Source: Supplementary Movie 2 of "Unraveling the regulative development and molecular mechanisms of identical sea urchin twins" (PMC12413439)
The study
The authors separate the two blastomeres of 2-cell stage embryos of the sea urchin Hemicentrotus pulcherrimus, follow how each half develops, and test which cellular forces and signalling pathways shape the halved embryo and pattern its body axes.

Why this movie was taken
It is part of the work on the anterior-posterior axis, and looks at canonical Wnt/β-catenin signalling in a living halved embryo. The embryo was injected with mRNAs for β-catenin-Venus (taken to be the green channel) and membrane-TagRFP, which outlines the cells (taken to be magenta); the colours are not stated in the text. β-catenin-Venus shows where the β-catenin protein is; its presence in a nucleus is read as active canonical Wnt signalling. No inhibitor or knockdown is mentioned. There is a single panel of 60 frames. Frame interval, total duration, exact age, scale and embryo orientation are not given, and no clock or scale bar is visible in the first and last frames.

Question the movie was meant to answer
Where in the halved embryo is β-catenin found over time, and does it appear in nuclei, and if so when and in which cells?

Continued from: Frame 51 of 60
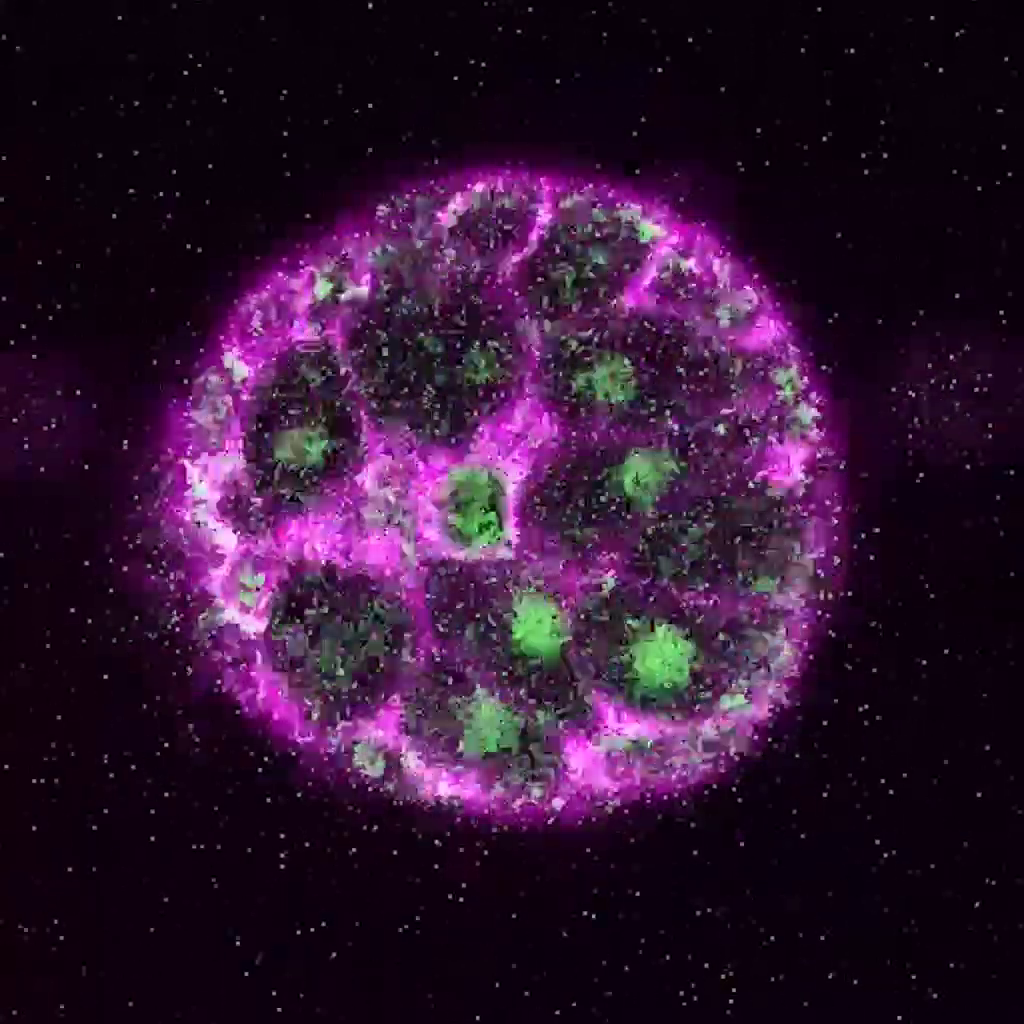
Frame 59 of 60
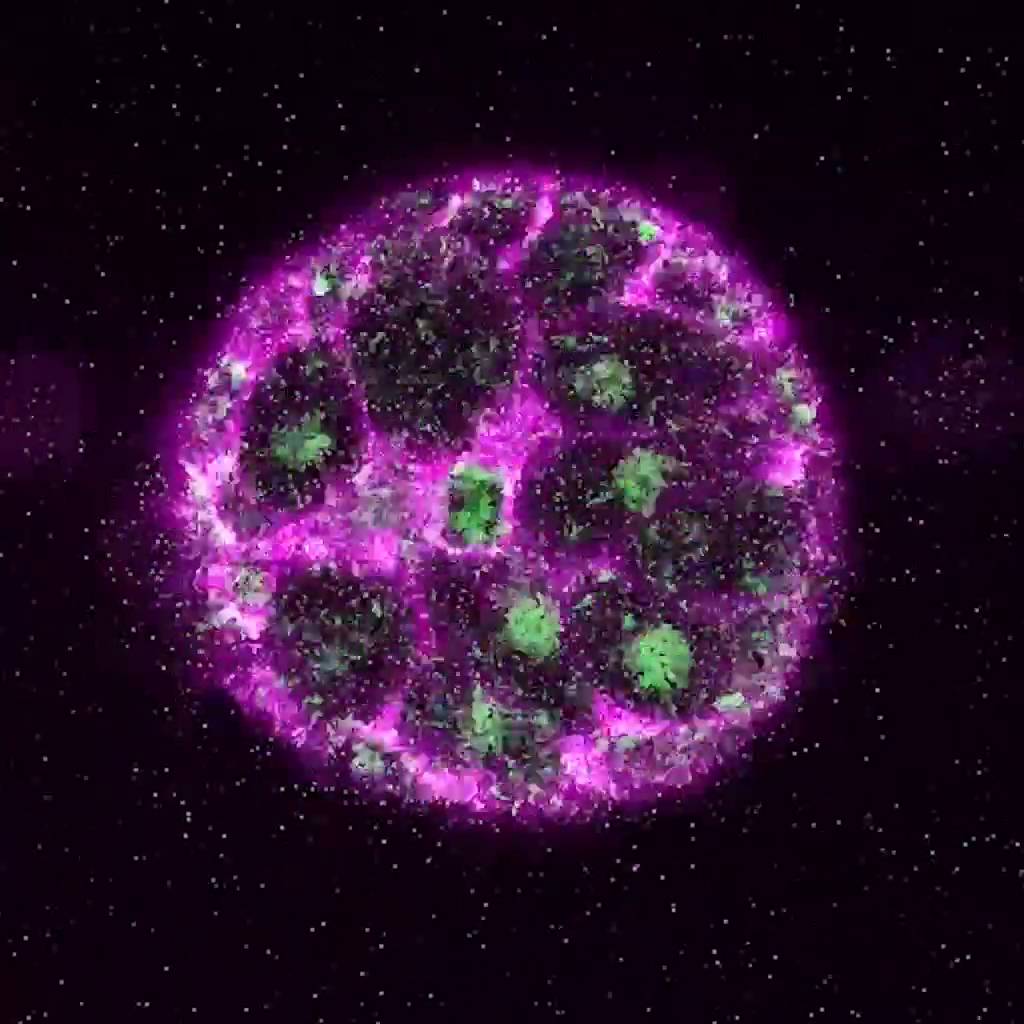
The half embryo ends with its nuclear β-catenin unevenly distributed and its cells nearly still, so the pattern looks like a maintained signalling state. The core pair, the marginal cell and the cell beside the central group, keep the strongest compact β-catenin-Venus. Both dim by about a tenth, but β-catenin-Venus falls by a similar share across the whole embryo, so bleaching is a better explanation than falling stabilisation.

The second marginal cell's compartment becomes smaller and more irregular in this plane, losing about a quarter of its area, while what remains of it is as bright as before. A nucleus slipping partly out of focus or changing shape fits this better than loss of nuclear β-catenin. A wide cell away from the core also loses its last faint patch. Yet moderate nuclear-sized signals persist farther along the side, in a flank cell across the embryo and in a cell among the wide ones, which argues for a core with weaker surroundings, not a sharply bounded territory. Persistence fits continued Wnt-dependent protection, but this plane alone cannot show TCF target activity or confirm which pole is vegetal.

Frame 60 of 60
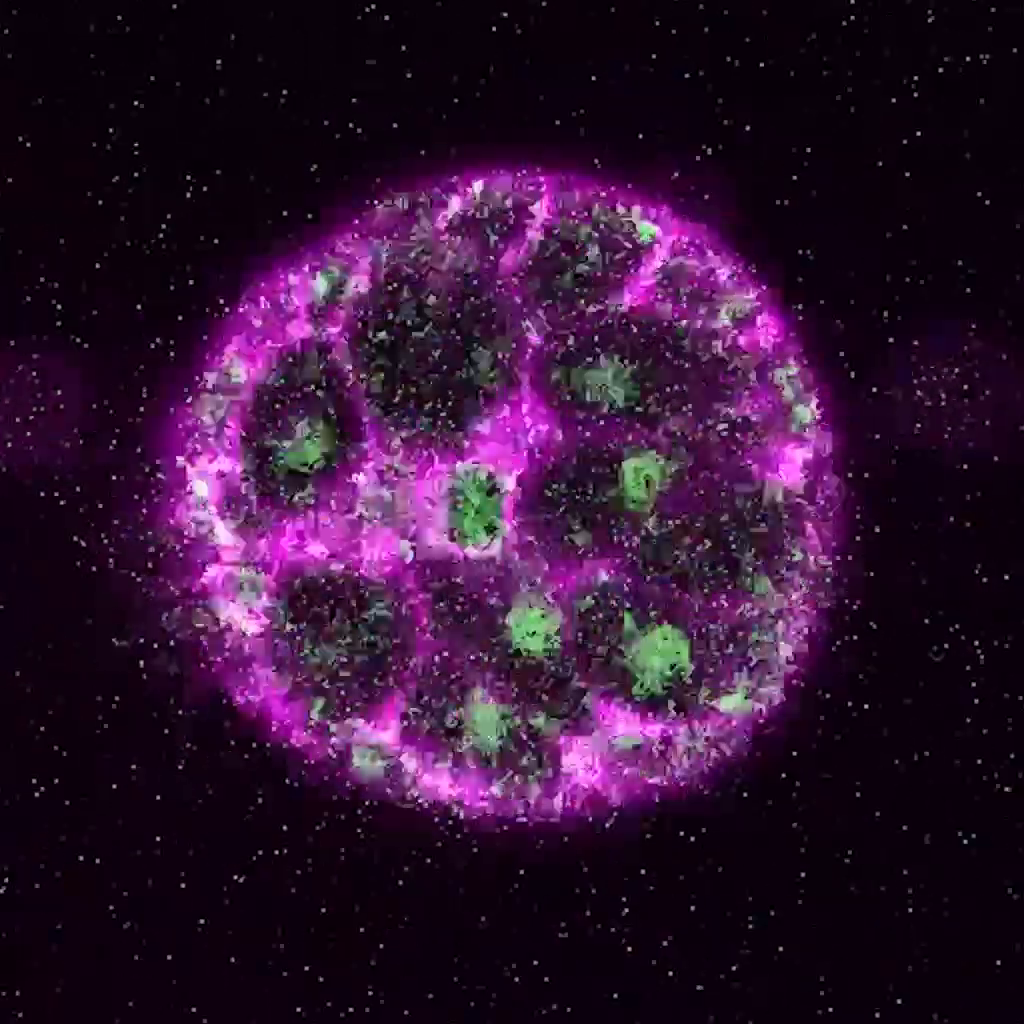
The half embryo does not visibly change in this last step. The core pair keeps the same bright, compact β-catenin-Venus, and the membrane-TagRFP borders stay in place, so stabilisation and import still appear to balance loss. The second marginal cell and the moderate compartments farther along the side, on the opposite flank and among the wide cells also persist, with differences no larger than frame-to-frame noise.

Overall, the movie supports regional nuclear β-catenin in a half embryo: variable early, then strong in a few neighbouring cells and weaker in others around the central group. That fits a half embryo re-establishing or retaining a vegetal Wnt domain, which in intact embryos specifies endomesoderm. The weaker nuclei argue against a simple one-sided pattern in this plane; a section skimming a disc of positive cells, the form the vegetal domain takes in intact blastulae of another sea urchin (PMC11661853), could look like this. Without a nuclear marker, orientation or fate readout, vegetal identity remains an inference, and the weaker signals may partly reflect injected protein.

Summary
A half embryo must set up its posterior axis from half the usual material. In intact sea urchin embryos, vegetal cells protect β-catenin from its destruction complex, and the protein enters nuclei to switch on endomesoderm genes with TCF. At frame 1, this half embryo carries β-catenin-Venus mainly as diffuse cytoplasmic and cortical signal. Two candidate nuclei appear by frame 7; the central one vanishes in one frame, while the marginal one is masked as a large, formerly rounded neighbour fills with diffuse signal by frame 13. From frame 14 compact signal gathers in that neighbour and in a second marginal cell, and by frame 27 a connected group is positive. Over the same period the embryo's outline draws in and rounds. From frame 35 the pattern is graded: a core pair is brightest, a second marginal cell stays a little lower, one cell fades, and three others around the central group gain. Cells around the centre shift near frame 47 without changing the core, which remains at frame 60. Stabilisation and import probably balance loss there. Mitotic exit could explain the early condensation, but no division was clearly seen.

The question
The movie answers partly. β-catenin is first cytoplasmic and cortical (frame 1), then concentrates in nucleus-sized compartments: tentatively at frame 7, convincingly from about frame 19, and persistently from frames 27 to 60. The strongest signal lies in a marginal cell and its neighbour beside the central group, with a slightly weaker second marginal cell. Moderate compartments rise between about frames 25 and 50 farther along that side, on the opposite flank and among the wide cells, so the signal is regionally enriched rather than confined to one sharp domain. This agrees with the authors' description of the movie as reactivation of canonical Wnt signalling when the half embryo forms a sphere. "Reactivation" implies an earlier active phase, which this movie does not show. Without a nuclear marker, orientation, time scale or target-gene reporter, the movie cannot establish vegetal identity, clock time of onset or transcriptional output.

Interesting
1. Compact β-catenin forms in a large cell shortly after that cell loses its rounded shape and fills with diffuse signal (frames 7–19). Mitosis may spread β-catenin through the cell until a new nucleus imports it, making each cell's Wnt signal intermittent. Confidence is moderate to low; co-imaging histone-mCherry in volume would separate mitosis from focus drift.

2. Two adjacent cells farther along the side diverge: one loses about two thirds of its nuclear contrast between frames 30 and 60, while its neighbour more than doubles between frames 25 and 43. The first could be leaving the Wnt-active state; in intact urchins, nuclear β-catenin later clears from micromere descendants but stays in macromere descendants (PMC11661853). The gains in outer cells differ from a report in which tagged β-catenin starts in all nuclei and is then cleared anteriorly (PMC8034878). Confidence is low, because one nucleus may leave the plane as the other enters. Lineage tracing with ratios to a co-injected nuclear marker, plus a TCF reporter, would test this.

3. The embryo's outline shrinks by about a tenth in this plane and becomes slightly rounder, mostly by frame 33, while nuclear signal first accumulates; both then level off. Membrane-TagRFP does not dim, so bleaching does not explain it. Closing into a sphere may bring cells into new contacts that restore Wnt signalling, or adhesion may shift β-catenin between junctions and nuclei. The timing is a correlation in one plane of one embryo. Volume imaging while closure is blocked, for example by inhibiting myosin, would test whether nuclear β-catenin depends on it.

